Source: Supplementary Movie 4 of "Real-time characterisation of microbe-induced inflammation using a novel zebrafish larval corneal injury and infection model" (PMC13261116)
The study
The authors scratch the cornea of living, anaesthetised 3-day-old zebrafish larvae with a fine needle, with or without bathing them in inflammatory mediators or live bacteria, and film innate immune cells in the cornea as a model of microbial keratitis.

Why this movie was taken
It compares immune cell motility in two injured corneas, side by side: left, injury alone; right, injury plus Pseudomonas aeruginosa in the bath. Larvae are Tg(K19:GFP; LysC:mTurquoise; mfap4:tdTomato-CAAX): basal epithelial cells green, neutrophils blue, macrophages magenta. Bacteria are yellow (CellVue Claret Far Red dye). Each image is a maximum projection of a spinning disc confocal stack (15 planes, 2 µm apart), taken every 20 s for 1.5 h. The printed clock (h:min:s) runs from 01:00:00 to 02:29:40; filming starts about 1 h after injury. Scale bars 100 µm. Thin circles and lines are overlaid on some cells, probably marks from manual tracking (TrackMate); the caption does not explain them.

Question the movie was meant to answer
How do neutrophils and macrophages move within the injured cornea, and does their movement differ when bacteria are present?

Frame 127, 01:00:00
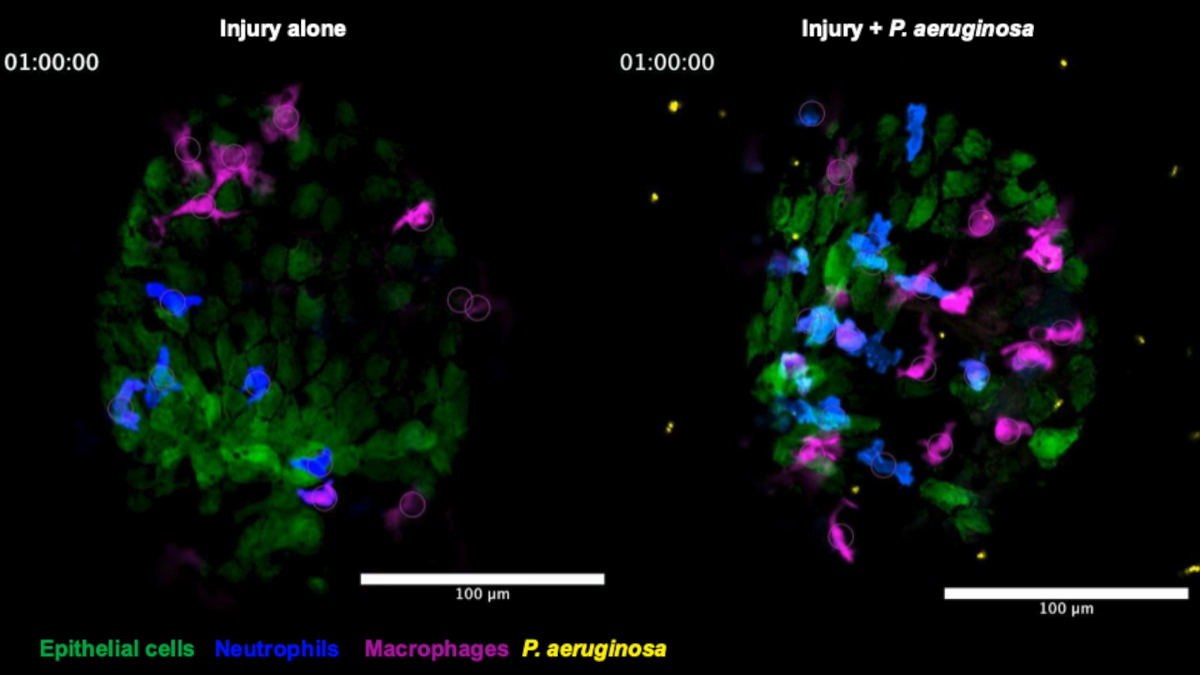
The larval cornea is a thin, transparent epithelium that normally holds few immune cells. In wounded zebrafish tissues generally, damaged cells release cues such as hydrogen peroxide, ATP and chemokines. Neutrophils crawl in quickly by amoeboid motion, while macrophages usually move more slowly, engulfing debris and microbes. The movie asks whether Pseudomonas, which adds its own products to these damage cues, changes how both cell types move.

One hour after scratching, both corneas already contain leukocytes, so the first arrivals were missed. With injury alone, about half a dozen neutrophils lie toward one side and the lower part of the cornea, and branched macrophages sit mainly near its margin. K19-positive basal cells still form a largely continuous sheet. With bacteria, roughly twice as many neutrophils and more macrophages occupy the tissue, including its centre, where K19-positive cells are sparse. Those gaps may be lost or displaced epithelium, but patchy reporter expression could also produce them. Many neutrophils are lobed or elongated, and several macrophages have a compact body with a tail, shapes that suggest crawling but do not prove it.

Most labelled bacteria lie outside the cornea, with only a few specks over it. Because depth is projected, overlapping neutrophil and macrophage signals do not establish contact or engulfment. With one eye per condition, wound size could also explain the difference.

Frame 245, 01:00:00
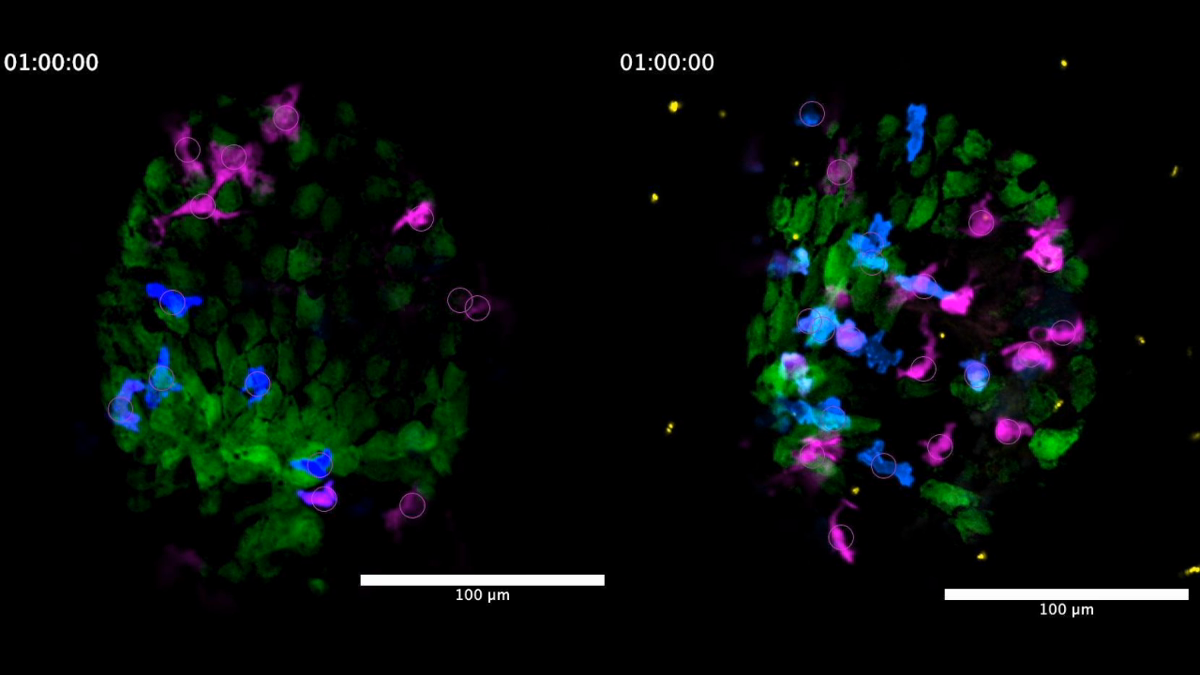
No biological time has passed: the clock still reads 01:00:00 and every leukocyte holds the same position and shape, so nothing can yet be said about speed or direction.

The still does hint at what macrophages in the bacteria-exposed cornea may be doing. Two near its margin enclose round, unlabelled spaces, which could be phagosomes or fluid-filled macropinosomes, or just gaps between folds of the membrane marked by tdTomato-CAAX. Another, among the upper epithelial cells, carries a tiny bright spot that may be a labelled bacterium. It could have been engulfed, but in a projection it could equally lie above or below the cell. If the spot travels with the macrophage in later frames, uptake or firm attachment becomes more likely.

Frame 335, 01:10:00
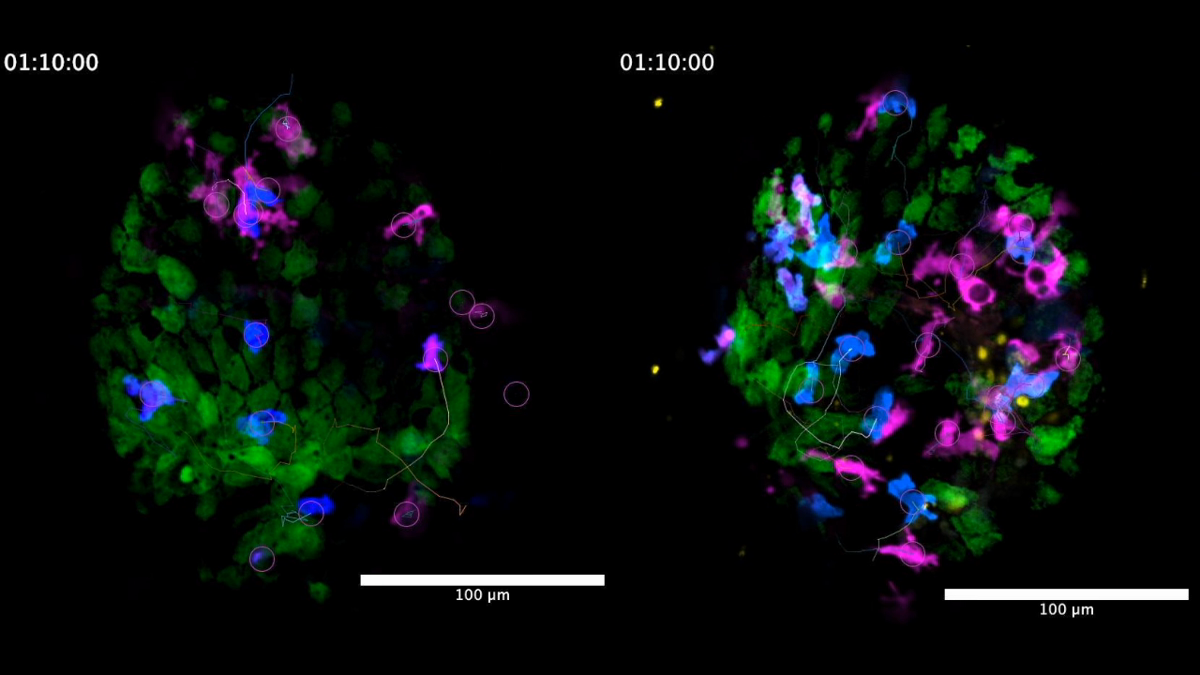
Neutrophils in both corneas are now patrolling quickly, while most macrophages stay put and reshape. With injury alone, a neutrophil enters from the upper margin and reaches the macrophage cluster within minutes. A cell carrying both leukocyte markers follows the margin at roughly 9 µm/min. Because both signals travel together, it is probably one co-expressing cell, perhaps a LysC-positive macrophage, rather than two overlapping ones.

In the bacteria-exposed cornea, neutrophils loop and reverse, suggesting local searching. From about 01:06 several gather where bacterial-dye signal accumulates beside macrophages, as chemoattractants from microbes or neighbouring leukocytes could cause. The signal's large, soft patches could be bacterial clumps, phagocytosed material or released dye. One neutrophil near the lower margin keeps bright specks for over a minute, favouring uptake or attachment. Macrophages there extend arms around round spaces, now larger and clearer, which supports vacuoles over membrane folds. The earlier macrophage-associated speck cannot be followed securely.

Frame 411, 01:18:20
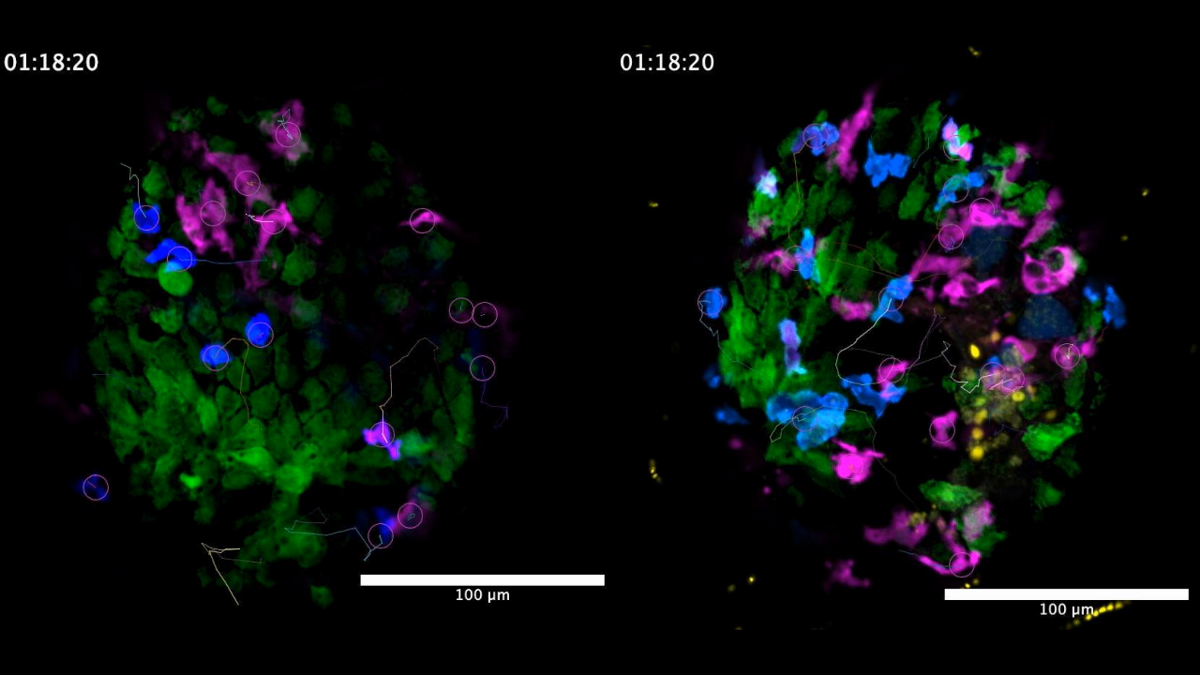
Neutrophil gatherings are proving temporary, while macrophages hold their ground. With injury alone, the neutrophil that had joined the macrophage cluster leaves it and stops beside a K19-bright epithelial cell. This cell rounded up and brightened in place between about 01:09 and 01:13, as a stressed or extruding cell might. Another neutrophil enters from the nearby margin. The cell carrying both leukocyte markers turns back, covering only about 37 µm net in 8 minutes, so it is not steadily following one cue.

In the bacteria-exposed cornea, the dense upper-side neutrophil group breaks up, and a new one forms at the lower side, away from the bacterial-dye deposits. The neutrophils beside those deposits leave by about 01:12, but another arrives within a few minutes and is still there at 01:18:20, while macrophages and most of the bright dye remain. Any attraction there is therefore local and does not hold every cell. One persistent macrophage vacuole encloses faint material, favouring engulfed debris over fluid alone. Nearby, large, dim, immobile bodies have become clear in the neutrophil channel, possibly damaged epithelial cells rather than neutrophils.

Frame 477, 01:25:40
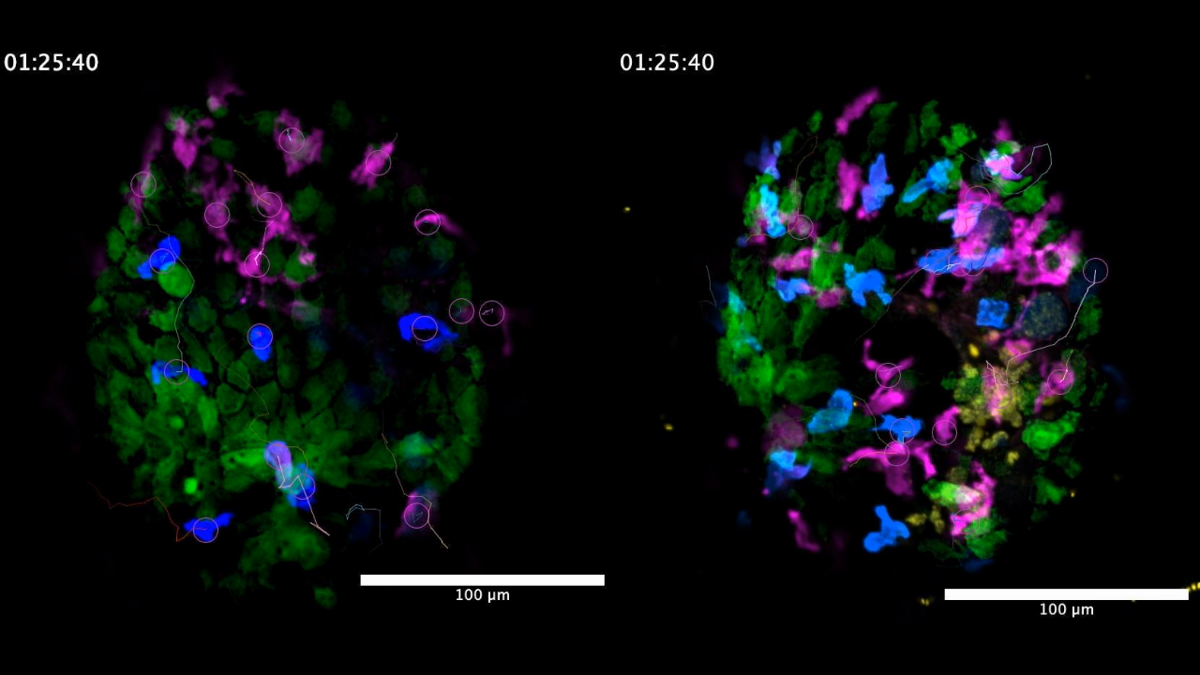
Neutrophils keep switching between pausing and directed crawling. With injury alone, at least one stays against the rounded K19-bright cell throughout, while another visits and leaves, consistent with a local cue or simple adhesion. A neutrophil from the central epithelium crosses about 60 µm (roughly 9 µm/min) and meets a cell carrying both leukocyte markers coming from the lower margin, while its former neighbour barely moves. Two more neutrophils move in from opposite margins.

In the bacteria-exposed cornea, the lower neutrophil group loosens. Macrophages spread over and beside the upper dim, immobile body from about 01:20, and neutrophils gather there later, possibly around dying tissue. The neutrophil that had stayed at the dye deposit leaves around 01:21 toward the margin, so it searched there for at least five minutes without being retained. The deposit becomes a broader, lobed patch, which could be dye-bearing debris or a focus change. One macrophage shows several vacuoles around 01:22, and another shifts about 18 µm with long arms extended, so not all macrophages hold their ground.

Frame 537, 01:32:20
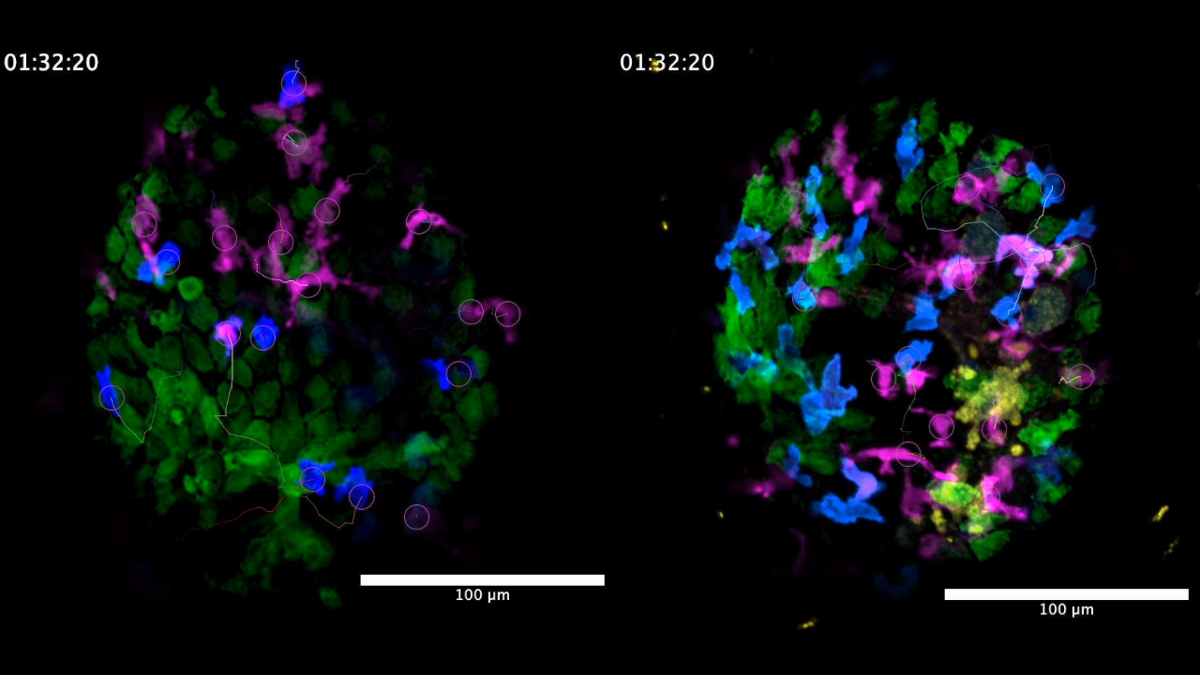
In both corneas some cells carrying both leukocyte markers now crawl as fast as neutrophils. With injury alone, one travels about 70 µm through the epithelium at roughly 10 µm/min and stops beside a neutrophil that has barely moved. This weakens my earlier "LysC-positive macrophage" reading: a neutrophil with mfap4 signal is also plausible, as speed alone does not set identity. Meanwhile the rounded K19-bright cell shrinks from about 01:27 to roughly 60% of its area and its centre dims, leaving a ring. A neutrophil touches it throughout but does not cover it, so the cell is probably dying or being extruded rather than being engulfed whole. Two macrophages move inward or extend arms, covering 20 to 30 µm. A neutrophil enters from the upper margin near the end.

In the bacteria-exposed cornea, macrophages largely uncover the upper dim body around 01:29, and a neutrophil overlaps the lower one only briefly near 01:28. Both bodies persist, so neither was cleared. A double-labelled cell loops around the upper body. By about 01:31 the macrophage overlapping the dye deposit shifts to its edge, leaving the deposit behind. Most of that dye is therefore not inside this macrophage, and may be in bacterial clumps or dye-bearing debris. Neutrophils regroup beside the central gap, showing continued local searching.

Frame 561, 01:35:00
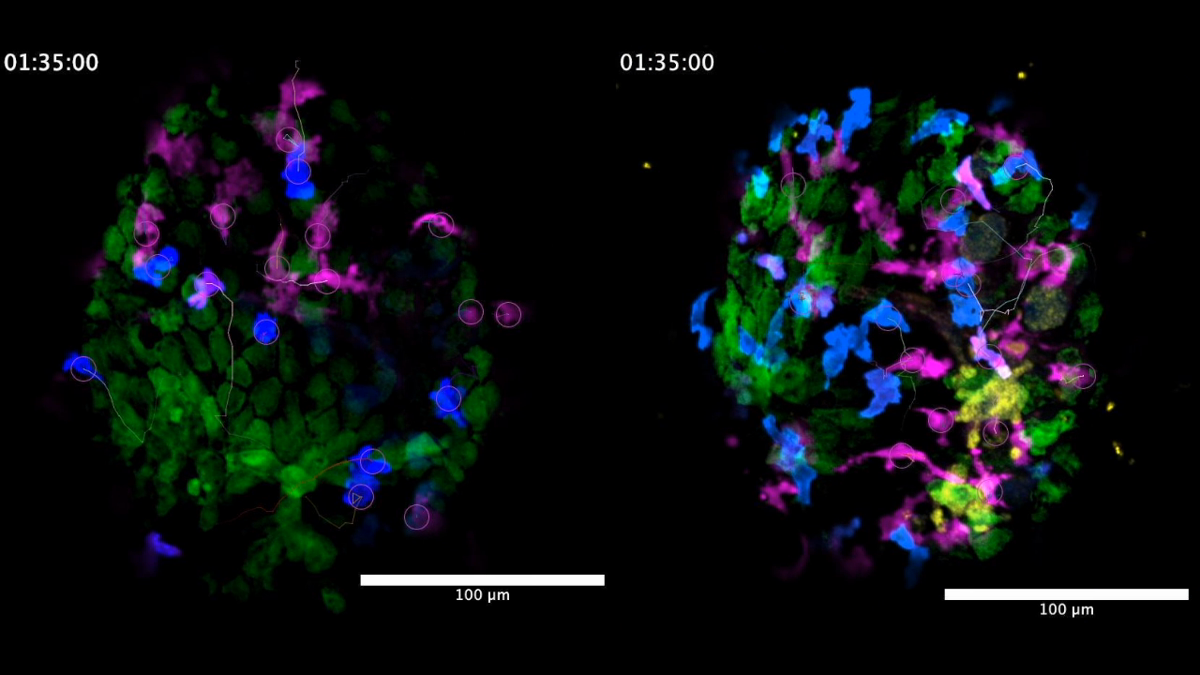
Leukocytes near one another are behaving independently: some sprint while their neighbours wait. With injury alone, the neutrophil from the upper margin crosses the macrophage cluster without stopping, covering about 36 µm at roughly 13 µm/min, while another crawls out past the margin. The double-labelled cell travels about 20 µm, reaches the shrunken K19-bright cell near 01:34 and then overlies it. The shrinkage came first, so this cell did not start it; it may be engulfing the remains or only covering them.

In the bacteria-exposed cornea, a double-labelled mass beside the upper dim body separates by 01:33:20, probably two overlapping cells parting. One skirts the body; the other pauses, then moves about 20 µm in the last minute to the dye deposit. Its very bright tip suggests contact or uptake, but projected overlap could look the same. Clumped neutrophils also separate and crawl into the K19-poor central gap, so it does not exclude them. Nearby macrophages mostly hold position, one stretching a long arm, and both dim bodies persist.

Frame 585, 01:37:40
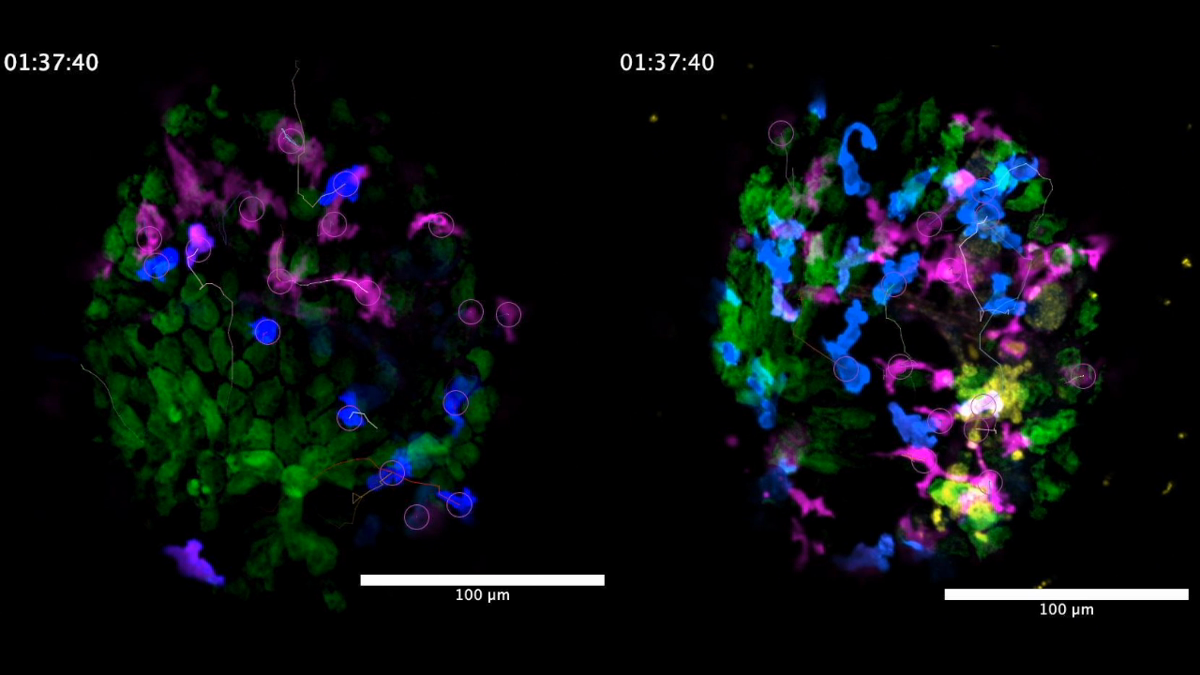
Neutrophils are regrouping around the upper dim body in the bacteria-exposed cornea, perhaps through a local tissue signal. One runs along its edge from about 01:36 and joins others at its upper side, while a macrophage spreads across its lower part. The body is now largely covered, which does not show that it is being cleared. The double-labelled cell reaches the dye deposit by 01:36 and stays spread over it, strengthening the case for attachment or uptake over a passing touch, although projection still hides depth. The macrophage with the long arm has retracted much of it. Another neutrophil bends into a hook, probably turning in tight tissue.

With injury alone, the neutrophil that crossed the macrophage cluster turns back, while the lower pair separates and one cell heads toward the margin. The double-labelled cell moves about 15 µm away, and no distinct rounded K19-bright cell reappears beneath it. Because that cell was already shrinking before contact, collapse or extrusion could explain its loss as well as engulfment; no uptake is visible.

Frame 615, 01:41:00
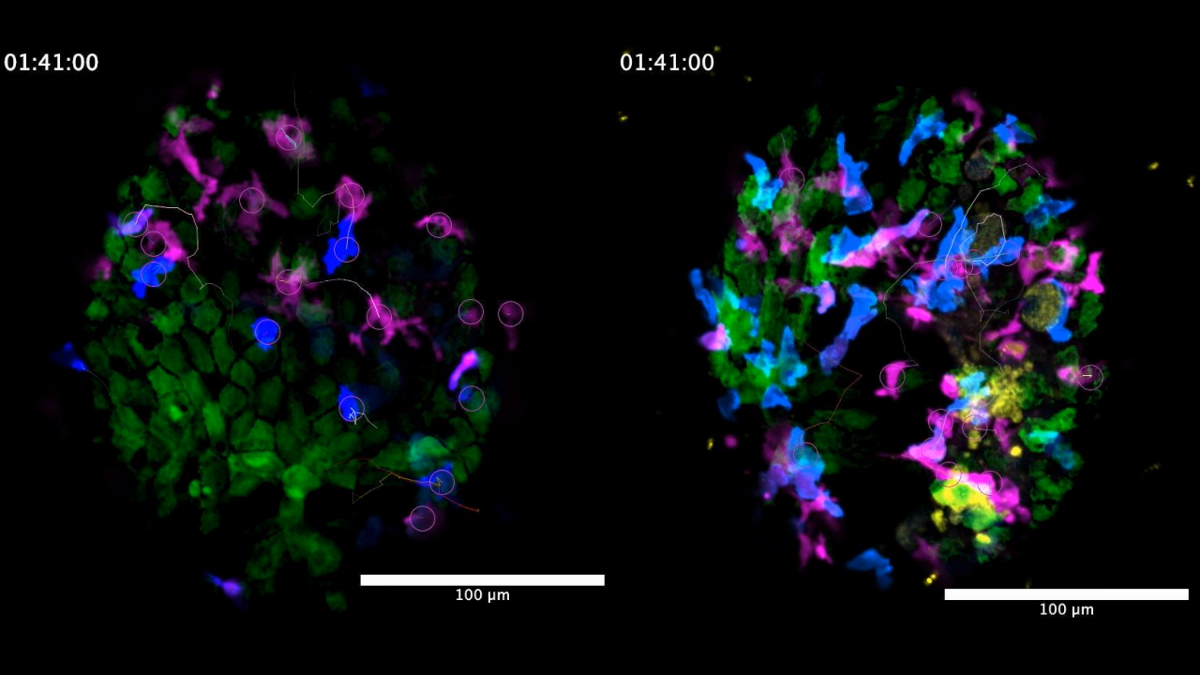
Neutrophils in the bacteria-exposed cornea are hugging both immobile bodies. Around the upper body they open into a partial ring from about 01:38:40, and another neutrophil caps the lower one, then slides along its edge. Both bodies remain, and their granular bacterial-dye signal has grown, so I should not have treated them as dim neutrophil-channel features alone. They may be dying cells loaded with dye or bacteria, too large for one neutrophil to engulf.

A neutrophil crosses from the central gap to a macrophage near the lower margin, about 40 µm at 12 µm/min, and another joins from below, probably drawn by a shared local cue. The double-labelled cell no longer covers most of the dye deposit, which weakens stable attachment or wholesale uptake, while by 01:41 a neutrophil has begun to spread over the deposit's upper part.

With injury alone, a double-labelled cell arcs to the macrophage at the margin at a similar speed and the upper neutrophil moves inward, while two others stay nearly still. Fast crawling therefore does not require bacteria.

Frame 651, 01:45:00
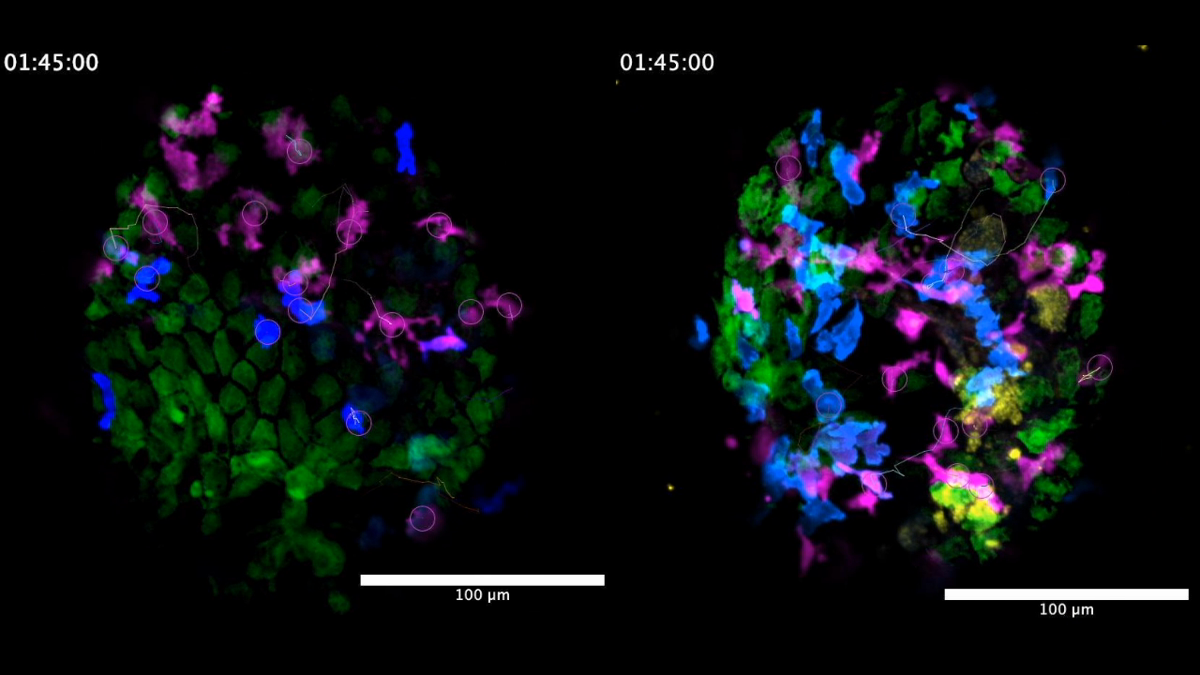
Neutrophils in the bacteria-exposed cornea are redistributing between sites rather than settling at either immobile body. Those around the upper body scatter, two crawling away in different directions, and the cell capping the lower body leaves. Both bodies remain, so this visit, like earlier ones, removed neither. Several neutrophils now line up between the upper body and the dye deposit, perhaps following a shared cue or a permissive path through the tissue. Not all move on: neutrophil signal stays spread over the deposit's upper part throughout. Neutrophil-labelled area is now about 2.5 times its starting value, so arrivals are outpacing departures.

The lower neutrophil group enlarges around 01:42–01:44 as cells crawl down from above, then begins to open out. A macrophage beside the deposit, possibly with weak LysC signal, pulls in its tail and travels about 30 µm toward this group. Neutrophil-derived signals could be recruiting it, though it may simply be searching.

With injury alone, the upper neutrophil travels roughly 30 µm to the central macrophage, stopping beside a neutrophil that remains still. Others enter from the upper and side margins while a lower one moves outward, so the injured cornea is still exchanging cells with surrounding tissue.

